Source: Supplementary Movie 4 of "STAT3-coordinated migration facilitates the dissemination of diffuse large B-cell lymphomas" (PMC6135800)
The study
The authors grow human diffuse large B-cell lymphoma cell lines in 3D collagen gels, film them by time-lapse microscopy, track individual cells, and test how signalling pathways and Rho-family proteins relate to cell movement.

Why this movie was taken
It tests RhoH, an atypical Rho-family protein that lacks GTPase activity and is found mainly in blood cells. All cells are the SU-DHL-5 line in 3D collagen gel (1.5 mg/ml). Three panels side by side: left, shScr (scramble control shRNA); middle, shRhoH#1; right, shRhoH#2 (two different shRNAs that knock down RhoH). The images are greyscale; no fluorescent marker is stated for this movie, and the exact contrast method is not given for it. The clock at top left runs from 00:00 to 06:00 (hours:minutes); the tracking methods give one image every 5 min for 6 h. Movement up or down through the gel was not counted in the tracking. Scale bar 50 µm.

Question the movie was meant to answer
Does lowering RhoH alter how these lymphoma cells behave in the collagen gel over 6 h, and if so, how?

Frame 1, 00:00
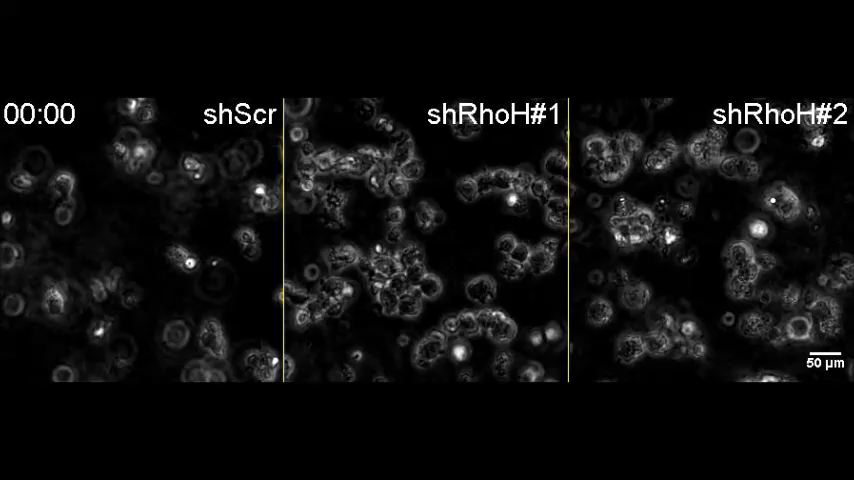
These are malignant B cells of the SU-DHL-5 line suspended in a mesh of collagen fibres, where a cell can move only by changing shape and squeezing through the pores. Lymphocytes in such gels usually move in an amoeboid way: actin polymerisation and myosin contraction push out a front and pull in the rear, with only weak adhesion, and Rho-family proteins such as Rac and RhoA coordinate these steps. RhoH cannot hydrolyse GTP, so it stays GTP-bound and is controlled largely by how much of it the cell makes. In other blood cells it modulates Rac signalling and chemokine responses, in directions that vary with cell type. Lowering it with two independent shRNAs asks whether these lymphoma cells need it to move or, conversely, are restrained by it.

At time zero, control cells lie mostly alone or in small groups; some are round, while others are elongated or bent, suggesting they are already polarised. Many knockdown cells instead sit in tight clusters and chains, with both shRNAs. Perhaps they dispersed less after seeding or stick together more, but uneven density or focal depth could also contribute. One frame cannot show motility; the coming hours must.

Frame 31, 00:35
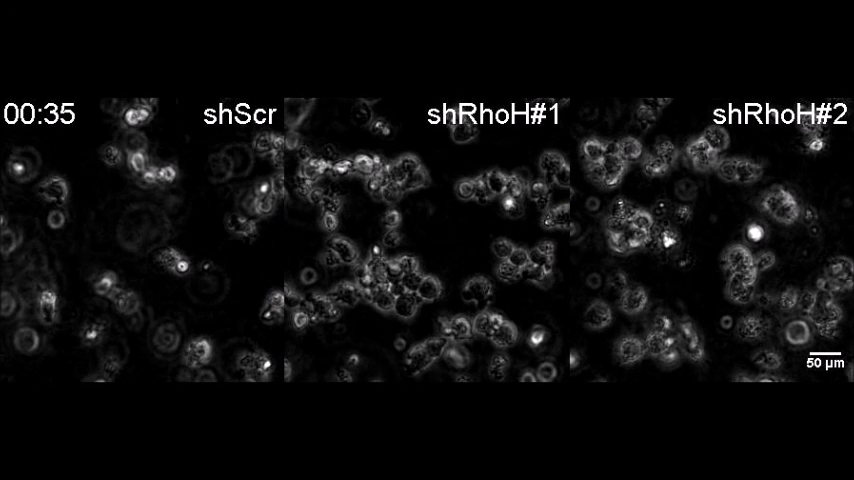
Control cells are already crawling actively through the collagen, repeatedly changing shape, as expected of amoeboid movement. One moves about a cell width toward a neighbouring group within the first five minutes, now looks ruffled rather than compact, and then rounds up beside that group. Another elongates and approaches a neighbouring pair by 00:10; after that, its identity is uncertain because cells shift so far between images. Not all controls move: a granular cell beside a bright body stays fixed throughout and may be dead or trapped.

RhoH-depleted cells are not frozen. With shRhoH#1, a lone cell elongates, covers about a cell width and joins the upper left cluster by 00:15, so single cells can still crawl, here into a cluster rather than away from one. Cells also change places within chains and clumps, while with shRhoH#2 a lower group rearranges. Yet most aggregates keep their positions, so much of this activity produces local reshuffling rather than travel. Lower RhoH may weaken productive polarity or traction, or cell–cell contacts may hold cells back. Crowding differed from the start, and cells also move out of focus, so this early contrast remains provisional.

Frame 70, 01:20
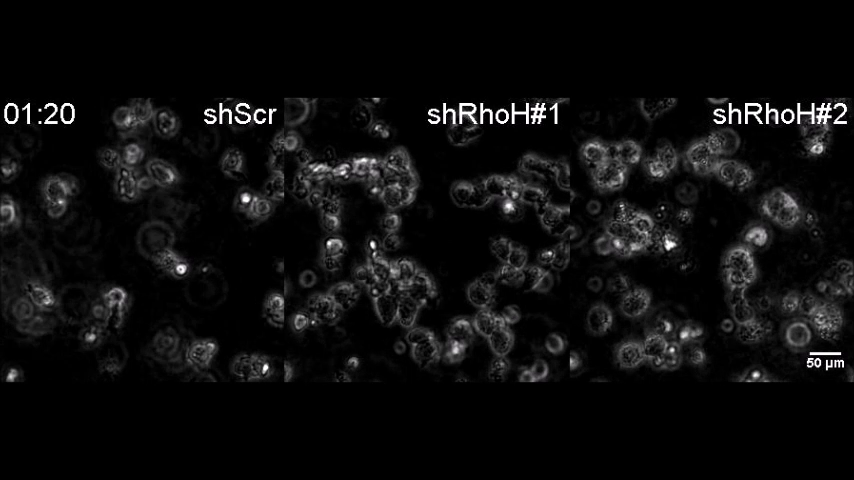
The contrast is now less about whether cells move than about whether they leave their neighbours. Control cells keep switching between round and elongated forms, and their small groups loosen and reassemble between images. Shape change does not guarantee travel, however: one control cell bends over a small round neighbour, stretches away by 01:05 and becomes lobed by 01:20, yet stays beside it.

RhoH-depleted cells remain mechanically active, but mostly while touching one another. With shRhoH#1, a bridge of one or more stretched cells links the central cluster to a lone cell at 00:55 and is withdrawn by 01:00. The compact group to its right then opens into a chain reaching the lower aggregate by 01:20. This coarse rearrangement goes beyond the local reshuffling noted earlier. With shRhoH#2, the column lengthens from about 01:00 as its lower cells draw out in single file toward a granular cell at its foot, while a bright round cell at its head becomes lobed and curved. Most other groups hold position.

Protrusion and contraction therefore evidently persist. Stronger cohesion or poorer directional persistence could explain the limited escape, but so could initial crowding.

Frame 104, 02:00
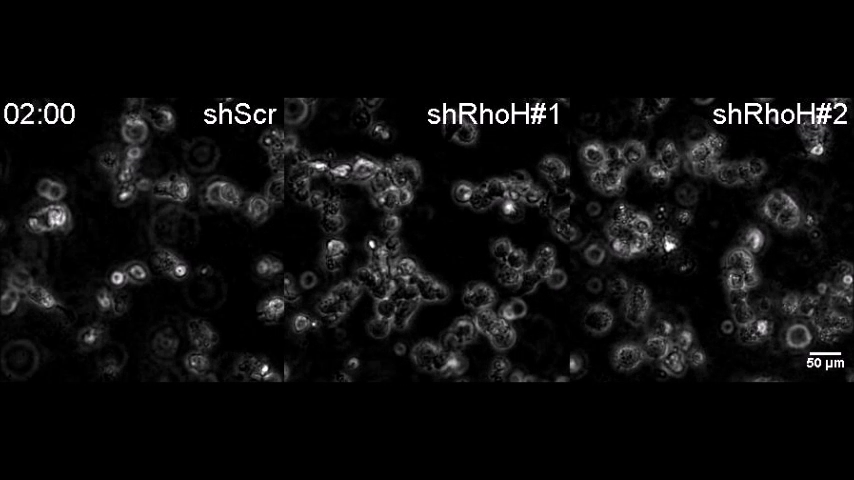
Control cells now show detachment followed by travel. A granular cell stretched across the lower left group at 01:20 is probably the one that pulls away: the group opens at 01:25, an elongated cell leaves it by 01:40, and a thin tail trails back toward the group at 01:45 and 01:50. By 02:00 the tail is gone and the body is compact, next to another round cell and close to the fixed granular cell. This fits a front advancing while the rear stays attached, then releases, probably by myosin contraction. Not every stretch succeeds: the granular cell at lower left draws out more than a cell length by 01:50, then shortens back to the same place.

With shRhoH#1, the chain to the lower aggregate breaks by about 01:40 and its lower cells regroup diagonally. The central cluster sends an arm toward the lone cell at 01:25, withdraws it, extends another in a different direction at 01:35 and reaches toward the lone cell again at 01:55, still without releasing a cell. With shRhoH#2, the column holds; the cell above it becomes briefly lobed, then elongated, without leaving. The defect may lie in sustaining polarity or separating fully, rather than in deforming, though crowding remains an alternative.

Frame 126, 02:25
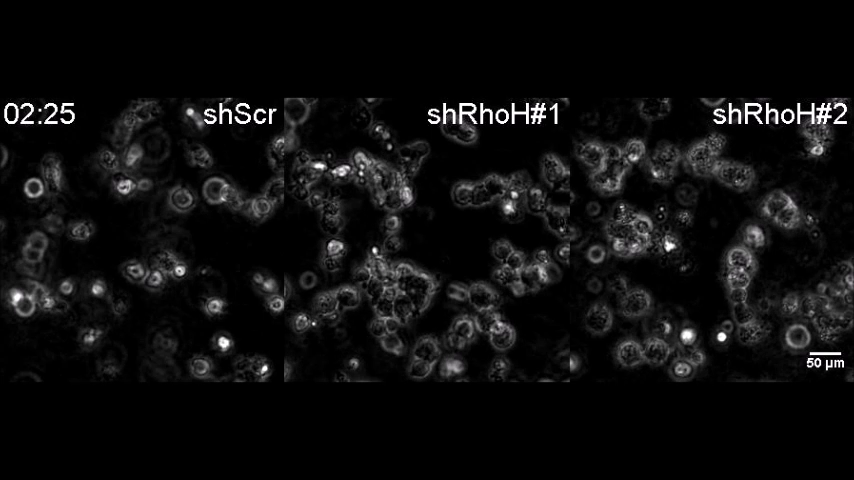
Control cells treat contact as temporary: they gather and disperse within 25 minutes. The two small groups on the left press into one compact cluster by 02:05, stretch into a column by 02:10, and by 02:20 have loosened into round cells beside an elongated, granular one. By 02:25 the cells there are spread apart, although exact identities are lost between images. Touching a neighbour therefore does not by itself trap these cells; adhesion is probably weak enough for contraction and protrusion to break it.

RhoH-depleted cells keep remodelling without dispersing like this. With shRhoH#1, the central cluster withdraws its sideways arm and becomes blockier, while its neighbours regroup. A cell at the edge of the upper left cluster pushes outward by 02:25 as a club, its narrow rear still joined to the cluster. With shRhoH#2, the column persists and its top cell only changes shape. Two bright round bodies appear near its lower groups by 02:10 and 02:20, then stay put; they may be rounded or dying cells, or cells entering focus.

This favours longer-lasting cohesion or weaker net propulsion over crowding alone, but cannot separate the two.

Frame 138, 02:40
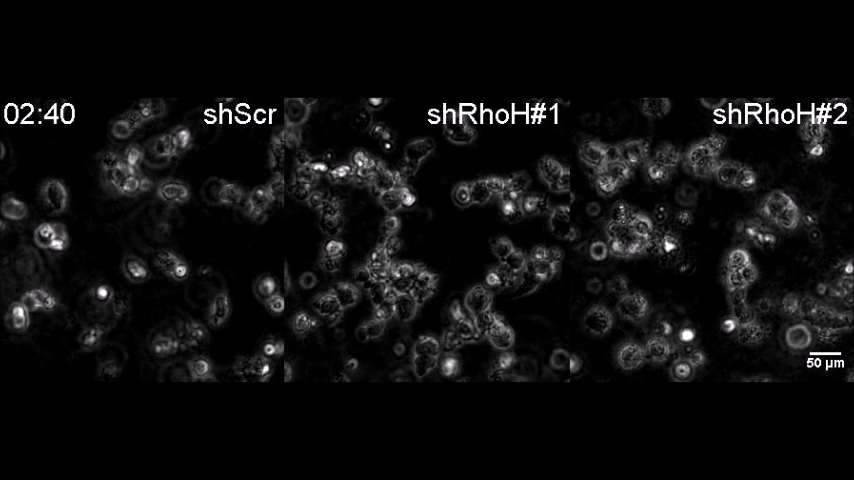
Control cells keep making and breaking contacts within minutes. Two overlapping round cells on the left separate by 02:30 as a granular neighbour elongates toward them, and by 02:40 a compact group has formed there. The round cell just above crawls about a cell width between images, then turns oval. Farther right, a touching pair is reduced to one cell by 02:30, its partner having left or gone out of focus; the remaining cell elongates, then shortens. Fast protrusion–contraction cycles with weak adhesion would explain this.

With shRhoH#1, cells below the right aggregate stretch into an arched chain by 02:40, but remain joined, while the central cluster only changes outline. With shRhoH#2, the column's top cell blurs, then is replaced by small bright bodies, separated from the column. That suggests blebbing or apoptotic fragmentation, though defocus is possible, and is not clear migration. A bright body I called stationary dims at 02:30 and reappears nearer the column's foot, so it is probably a living cell.

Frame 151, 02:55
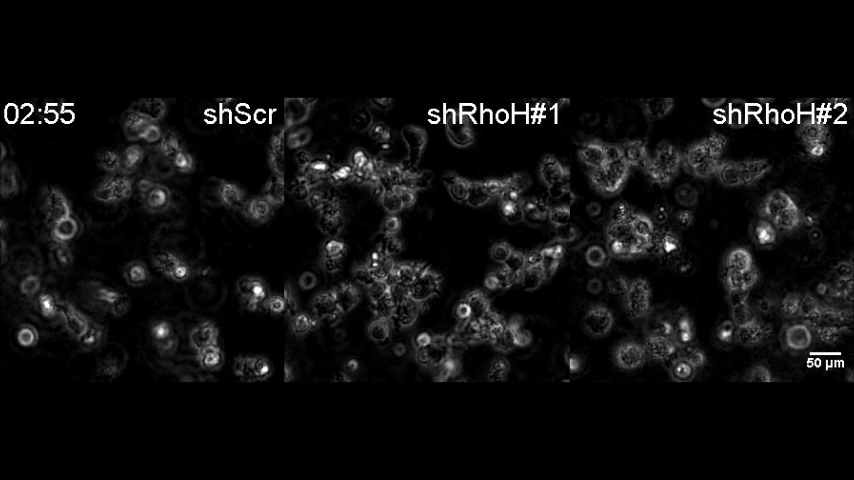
Control cells complete whole crawling steps within this quarter hour. A small, isolated round cell stretches by 02:45, rounds up about a cell width away by 02:50, then stretches again, as expected if the front advances and contraction gathers in the rear. Nearby, the compact left-hand group opens, and a round cell ends up against the granular cell above it. Lower down, another granular cell draws out into a long, narrow body. One oval control cell, however, only cycles through shapes in place.

With shRhoH#1, the arched chain contracts into a compact, roughly triangular clump by 02:45, then broadens. The club-shaped cell beside the upper cluster rounds up at 02:45 and stretches again by 02:50 without leaving. Fine straight spikes stand out from one flank of the central cluster by 02:50; they could be retraction fibres or collagen pulled taut, and the contrast cannot tell which. Contractility probably persists, but mostly reshapes groups. With shRhoH#2, the column and most clusters hold. The small bodies I suggested might be apoptotic fragments give way to a single bright, compact body by 02:50, so a blebbing or refocusing living cell is likelier.

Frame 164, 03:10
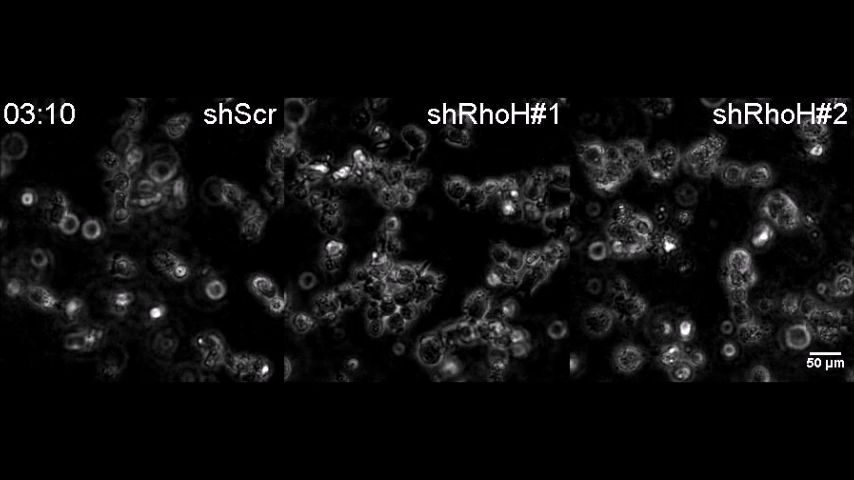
Control cells again treat contacts as brief. Beside the upper left granular cell, the attached round cell stretches by 03:00; by 03:05 two round cells hang from it in a chain, and by 03:10 the outer one is free. The two are each close to the original in size, so a second cell joining and leaving is likelier than division, though division is not excluded. Farther right, a round cell separates from a pair by 03:00 and then travels more than a cell width, while the cell left behind elongates. The lower left cells press together by 03:00 and are spread out by 03:10.

With shRhoH#1, the lower part of the central cluster resolves into closely fitted rounded cells, while the spikes on its flank persist; the lower aggregate re-forms an arch, and the club-shaped cell shortens without leaving. With shRhoH#2, an elongated body at the upper chain resolves into two round cells; one nears the compact oval group below by 03:05, then sits beside its partner. A small bright cell near the column's foot crawls about its own width by 03:05. Local motility therefore persists, but cells still seldom escape their neighbours, while the column holds.

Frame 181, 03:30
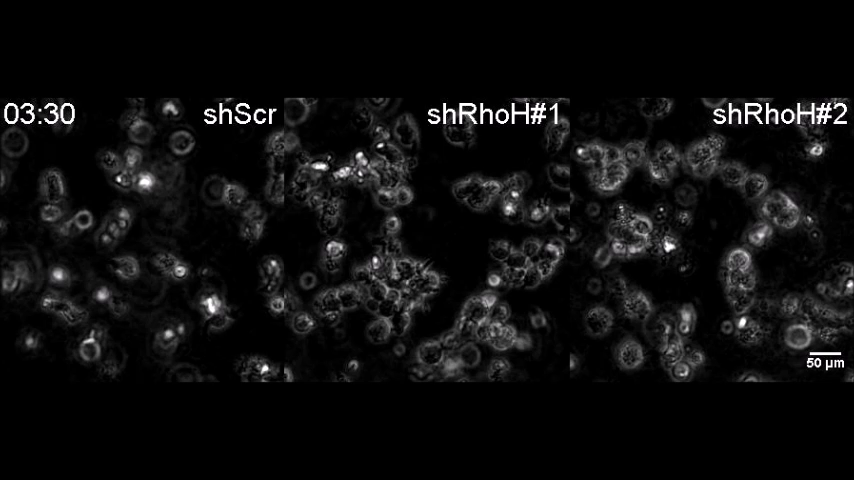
Control cells keep turning shape change into displacement. The upper stack of elongated cells breaks up by 03:20, and the granular chain below it separates as its lower cell crawls away, ending in a lobed, elongated group by 03:30. A round cell beside them has a thin tail at 03:30, probably a rear still attached and awaiting release. Motility is uneven, though: one control cell passes through lobed, bent and crescent forms with little net travel, while the granular cell with the bright body stays fixed.

With shRhoH#1, the right aggregate stretches into an arch, touches the lower aggregate by 03:20–03:25, then retracts into a compact group by 03:30 as the lower one heaps up. The club-shaped cell re-extends its tail and shortens again in place. Contacts between groups can therefore be brief, so uniformly stronger adhesion seems too simple; weak sustained propulsion may contribute. With shRhoH#2, the paired cells stretch, round up and now bridge toward the oval group. The column keeps its place, but its foot gathers upward by 03:20, and a small bright cell crawls up to it by 03:30, so some single cells still travel here.

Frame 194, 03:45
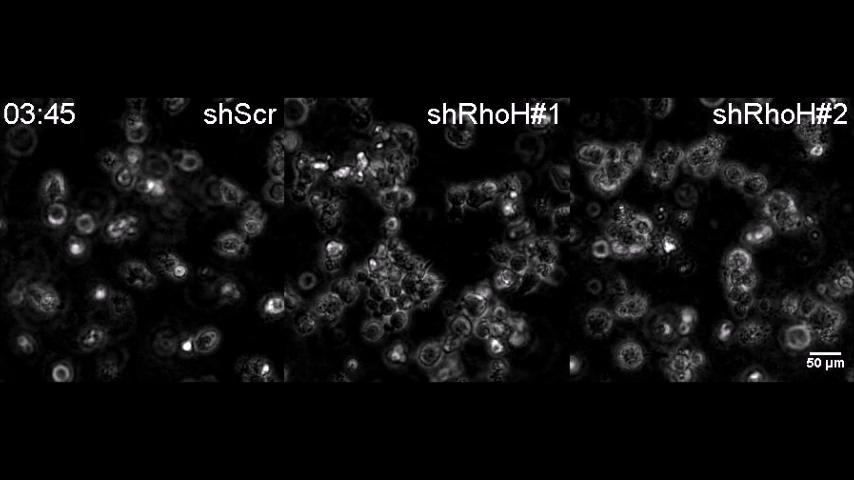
Control cells again split from one partner and meet another within minutes. The bright cell and the crescent-shaped cell under it have parted by 03:35, leaving a large granular cell and a ruffled one more than a cell width apart. Farther up, a lobed cell touching a round one at 03:35 draws slightly apart by 03:40 and lengthens, still lobed, by 03:45. A cell at the right fans out toward a round neighbour, then gathers into a compact body, as if a spread front were followed by contraction. The cell beside the fixed granular one turns spiky, then oval, with little net travel.

With shRhoH#1, the right aggregate bridges to the lower one at 03:35, retracts by 03:40 and reaches it again by 03:45. These repeated cycles show that protrusion and contraction persist, yet no cell clearly breaks free. With shRhoH#2, one of the paired cells touches the oval group at 03:35, then returns to its partner, and the small bright cell leaves the column's foot by 03:40. Extension without lasting displacement suits poorly sustained polarity, tethering, or both.

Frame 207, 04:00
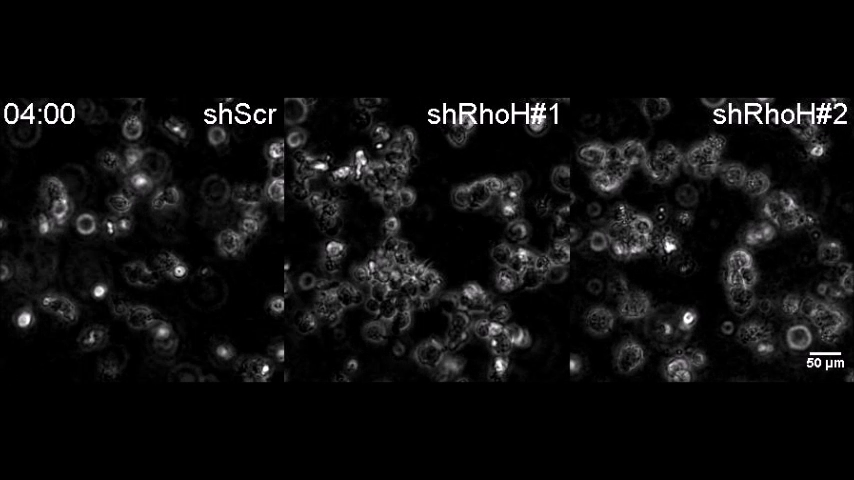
Control cells keep dissolving and rebuilding contacts. On the upper left, the round cell under the long granular one has a bright cell pressed beneath it by 03:55; by 04:00 that cell lies to one side and an arched cell overlaps the round one. The lobed cell nearby compacts into a bright oval by 03:55, then is replaced by two small bright bodies. Blebbing or apoptotic fragmentation would fit, as would refocusing; they look small for daughter cells. The cell beside the fixed granular one turns spiky, broadens, then lengthens with a thin strand toward it, showing protrusive activity without escape.

With shRhoH#1, the right aggregate withdraws from the lower one and opens into a ring-like chain by 03:55. A round cell then lies free in the gap, but by 04:00 the lower aggregate probably includes it again. Separation is therefore possible but seems short-lived, which argues against purely irreversible adhesion. With shRhoH#2, the column and pair hold; a bright cell among the lower groups rounds up without leaving.

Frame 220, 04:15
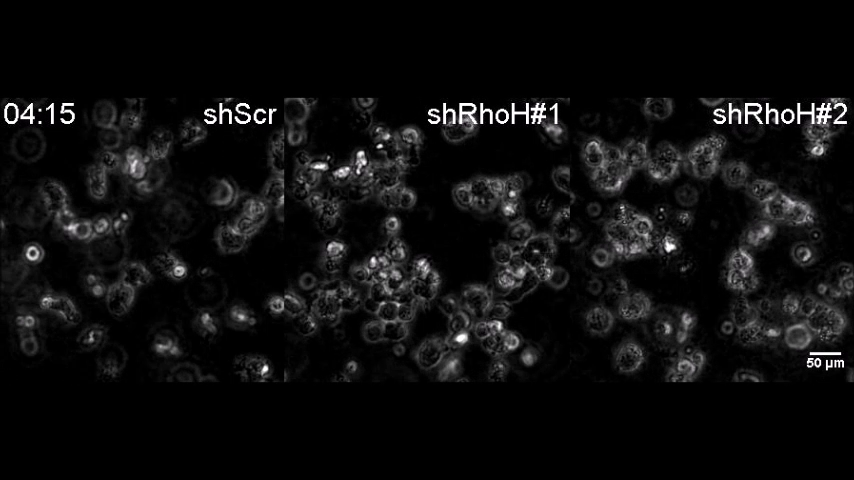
Control cells show that movement fails when the rear does not let go. The bent granular cell at lower left rounds up, draws out behind a long thin tail by 04:10, then recoils, while the small bright knob at its end stays fixed. It has stretched from and returned to this spot since at least 01:30, so the knob is probably a rear anchored or wedged in the collagen. By contrast, the bright cell beside the upper granular cell detaches by 04:05 and ends more than a cell width away. Other cells join that granular cell in a chain. The small bodies there become a ruffled, changing mass, which weakens my apoptosis suggestion.

With shRhoH#1, the right aggregate bridges to the lower one at 04:05, retracts, then extends a thin edge toward it by 04:15, while the central cluster rearranges its rounded cells. With shRhoH#2, one paired cell appears to join the oval group by 04:05, leaving its partner, and the column's upper cells stay put as its lower end loosens and separates. Partner exchange is therefore possible, but travel stays local.

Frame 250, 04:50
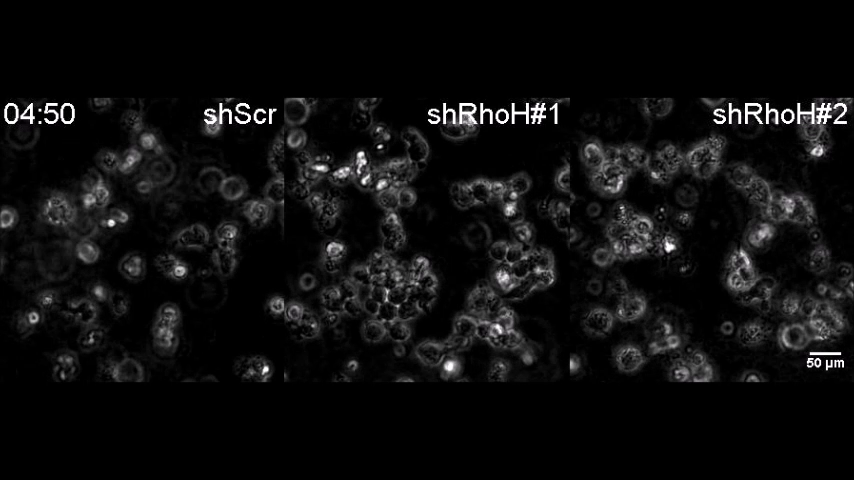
Control cells continue to use contact as a passing step in crawling. Granular cells arrive beside the fixed cell and its bright body by 04:30, and at 04:35 a stretched one lies across it. By 04:45 two large granular bodies are joined by a thin curved strand, and by 04:50 they are separate. A late cytokinetic bridge cannot be excluded, but a stretched tail or contact between crawling cells fits better, since similar cells arrived beforehand. The neighbour on the other side only rounds up and becomes lobed, with little net travel.

With shRhoH#1, the central cluster keeps its closely fitted rounded cells and much the same area, with a stretched cell or cells again linking it to the cell above. A round, out-of-focus cell, probably from beneath the upper right cluster, drifts into the open gap by 04:35–04:40, so occasional single cells do leave. The upper right cluster extends a pointed end at 04:30 and retracts it. With shRhoH#2, the paired cell that had met the oval group is back with its partner by about 04:25, and the oval group opens into two cells side by side. The column's lower cells spread sideways by 04:35. Lower RhoH thus leaves cells deformable but still rarely dispersing.

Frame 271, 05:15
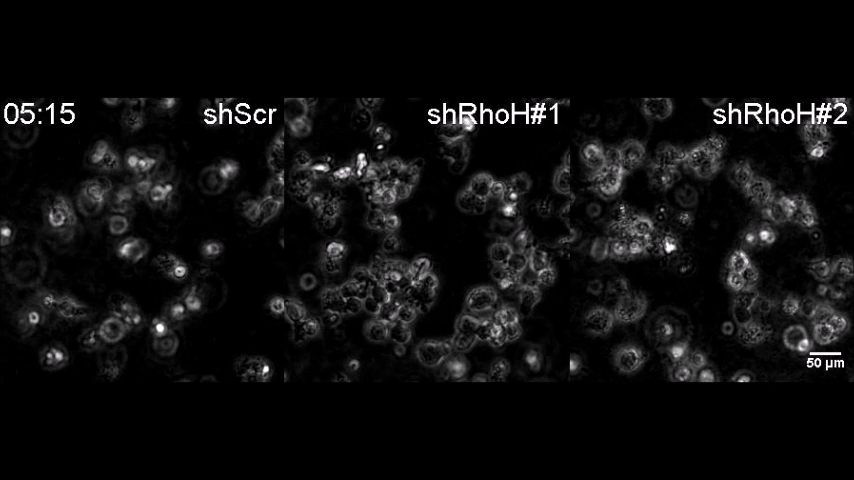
Control cells now reshape and relocate between successive images, and even a cell that had seemed held in place can leave. The lobed neighbour of the fixed granular cell, which had shown little net travel, probably stretches away by 04:55 and has left its site by 05:00. On the other side, the large granular group disperses. A ruffled cell there fans into an irregular front by 05:00, and a compact two-lobed cell reaches the fixed body by 05:10 but is gone by 05:15. Its waist could reflect squeezing through a pore; I cannot exclude division. The fixed cell is unchanged, supporting death or entrapment.

With shRhoH#1, the central cluster's upper cells look ruffled while its lower rim of rounded cells stays in place, without scattering. The right aggregate reorganises into a column toward the lower one, and the out-of-focus round cell in the gap is back beside that aggregate by 05:10. A crescent-shaped cell, probably the club-shaped cell tethered there since 02:25, crosses from the upper left cluster to the group above it by 05:05: escape is possible, but ends in new contacts. With shRhoH#2, the column holds while the round cell above it resolves into two bright bodies, either lobes or two cells.

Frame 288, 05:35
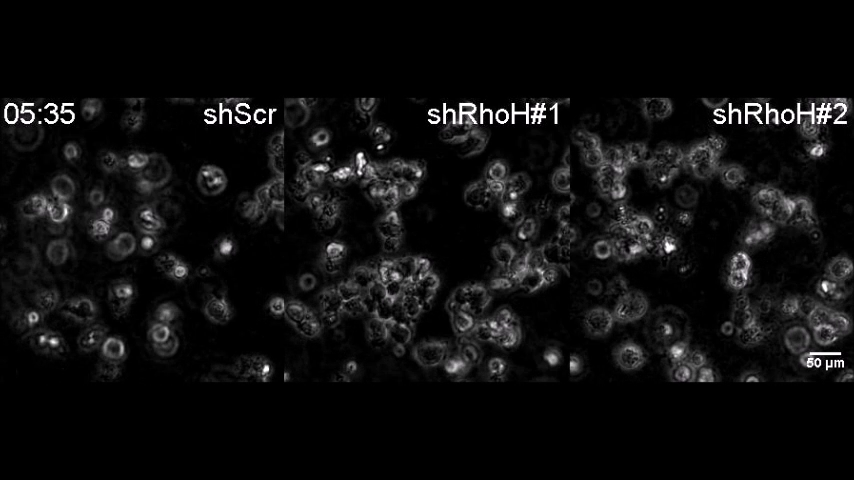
Control cells show both sustained travel and failed travel. One round cell on the upper left probably crosses about three cell widths in 20 minutes, heading broadly the same way at each step. It looks round in every image, so its crawling shape may fall between images or out of focus. Below it, the tethered granular cell rounds up, stretches, then gathers into an arched body by 05:35, with a smaller granular body left at its old anchor point. Its front and contraction still work, but its rear has probably not let go. The fixed granular cell is unchanged.

With shRhoH#1, the lower aggregate becomes star-shaped at 05:30, and the right aggregate extends a thin edge toward it by 05:35. The central cluster repacks without shedding cells, so force generation probably persists with little dispersal. With shRhoH#2, the two bright bodies give way to one elongated form reaching toward the neighbouring oval group, making a lobed single cell likelier. One paired cell joins that group by 05:30, leaving its partner between clusters. The upper left cluster also narrows and extends toward the cluster below it, while the column holds. Cells can therefore be displaced together, but directed travel like the control's is not evident.

